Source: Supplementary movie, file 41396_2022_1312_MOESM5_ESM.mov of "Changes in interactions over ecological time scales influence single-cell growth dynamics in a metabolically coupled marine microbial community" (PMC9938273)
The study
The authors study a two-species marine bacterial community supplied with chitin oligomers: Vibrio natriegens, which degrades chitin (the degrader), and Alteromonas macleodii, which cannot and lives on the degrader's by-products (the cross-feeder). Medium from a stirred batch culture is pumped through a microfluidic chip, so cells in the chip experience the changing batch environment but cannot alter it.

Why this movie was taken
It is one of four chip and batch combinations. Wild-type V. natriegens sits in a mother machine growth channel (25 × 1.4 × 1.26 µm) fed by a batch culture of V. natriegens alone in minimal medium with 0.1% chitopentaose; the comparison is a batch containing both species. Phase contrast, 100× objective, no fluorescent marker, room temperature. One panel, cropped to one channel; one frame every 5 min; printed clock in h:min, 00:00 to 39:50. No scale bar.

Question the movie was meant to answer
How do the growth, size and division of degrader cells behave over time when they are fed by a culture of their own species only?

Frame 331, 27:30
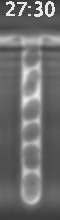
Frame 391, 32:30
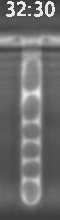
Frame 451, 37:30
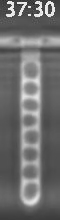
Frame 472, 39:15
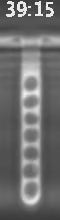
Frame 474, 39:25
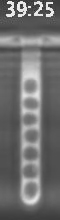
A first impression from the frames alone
Near-standstill breaks into a growth burst along the whole channel after about 32 h. Seen: the four short cells nearest the closed end barely enlarge from about 29:35 to 31:50. From about 32:10 every cell enlarges, and by 33:00 all are clearly longer and wider (notes: peak doubling near 1.7 h). Cells at different depths and with different histories respond together, and the burst fades within about 1.5 h. Inference: the cue is in the shared medium, not in individual cell timing. Possible sources are a late metabolic switch in the batch such as acetate re-use, carbon from dying batch cells, chitin fragments released late, or a flow or medium disturbance. The background gives no reason for a pulse 32 h into a batch that should be depleted.

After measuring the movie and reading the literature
Late growth burst is the paper's second phase
After almost stopping at about 30 hours, all the bacteria that could be followed in this one channel grew fast from about 32 to 34.5 hours and then stopped again; the paper's supplement already plots such a burst, and the authors attribute late growth to the bacteria re-using their own waste products.

What cannot be tested comes first: the movie shows one channel, with no neighbouring channels, batch chemistry or pump record. The burst is seen; its cause is inferred.

The burst is real. Following the bright gaps between cells, 6 of 6 intervals sped up. The channel elongated at 0.023/h at 29.5-32 h, 0.30/h at 32.5-33.5 h (peak 0.41/h) and 0.16/h until about 34.6 h, then was near zero. Drift, contrast and frame order are clean. Starts fitted to each interval alone spread from 31.94 to 32.46 h, the outer three before the deep three but not in strict order. Two things went against the description. Widening is not confirmed: ellipse masks touched the walls, and profile widths hardly changed or became erratic. And one deep interval was flat in the tail of the burst while two still grew.

The strongest rival is in the movie itself. A cell jammed in the mouth leaves between 32:25 and 32:30. Six of seven other exits are followed by a smaller rise, the deep cells start close to the exit, and pressure release is known to free growth in E. coli channels. But the outer three intervals start clearly earlier, the rise is nearly six times the usual one, and growth stays at zero after 36 h with the mouth open. Release may shape the deep cells' response; it is unlikely to be the main cause.

The degrader movie on co-culture is flat at this hour; the two cross-feeder movies could not be measured.

The source paper decides. It describes a secondary growth phase on mono-culture medium and explains it by re-uptake of by-products such as acetate. Fig S2, replicate 1, has this channel's history: hump, trough at 30 h, peak near 33 h, then zero. Several channels bend up together in Fig 3B, and the late advantage holds in both halves of the channel. So the first reader's inference, a cue in the shared medium, is supported. Its reach is limited: 2 of 4 replicates peak sharply, one has a plateau and one no clear peak, and a co-culture replicate has its own pulse near 19 h. Cross-feeders peak near this time in 2 of 4 replicates.

The substance is open. Mean acetate is the same at 24 and 36 h, with sparse, scattered sampling. What is left as new is only the undiscussed shape, near arrest and then a sharp second pulse, in one replicate. The burst itself is in print.

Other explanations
1. Plug release at the mouth. A cell jammed there is last seen at 32:25 and gone at 32:30. FOR: 6 of 7 other exits are followed by a higher rate (mean +0.05/h, resampling p = 0.0006; 24:20 goes the other way). Onsets of the three deep intervals (32.29-32.46 h) lie close to the exit, and for the second deepest the interval 32.40-32.50 h includes it. Pressure release followed by resumed growth is known in E. coli. AGAINST: the outer three intervals start clearly before the exit (31.94-32.21 h), the protruding cell extends from about 32:00, the rise is +0.28/h, growth is near zero after 36 h with the mouth open, and the replicate mean peaks at the same hour. Growth may also be what pushes cells out. As main cause 0.06; as a contributor to the timing and sharpness in deep cells 0.5.
2. Pump or flow disturbance: no image sign, but not testable without a log. 0.05.
3. By-products other than acetate, chitin fragments or lysate in the batch (a sub-case of the medium cue): not excluded, and the paper allows other metabolites. 0.45.
4. Coincident individual cell timing: 6 of 6 intervals and the replicate mean speak against. Below 0.01.
5. Image artefact: gap motion, divisions and steady optics speak against. Below 0.01.

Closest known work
PMC9938273 (source, opened): nearest; the same burst is plotted in Fig S2 and explained as secondary growth on by-products. Left over: a trough then a sharp pulse, visible in S2 but not discussed in the text read, and the single-channel timing measured here. PMC5938360 (opened in passages): E. coli in dead-end channels resumes growth after pressure release; relevant to the plug rival, but in 100 micrometre channels with no batch feeding. PMC10232422 (opened in passages): Vibrio splendidus 1A01 excretes acetate and ammonium on GlcNAc, and acidified co-cultures arrest and recover; differs in being a bulk co-culture, and 1A01 did not grow on acetate. PMC4850433 and PMC10425510 (not opened, abstracts only): diauxic lag. PMC12089209 (not opened, abstract only): overflow metabolism in V. natriegens.

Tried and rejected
Drift, focus and repeated frames. Mouth unblocking as the main cause: rejected on the outer cells and the replicate mean, but not excluded as a contributor for the deep cells. My own earlier statements withdrawn: that all cells start 25 min before the exit, and that deep cells measurably widen. A mouth-to-end diffusion delay is suggested but not established, since onsets are not monotonic. The rate is unreliable at 7-12.5 h, when the whole column shifts.

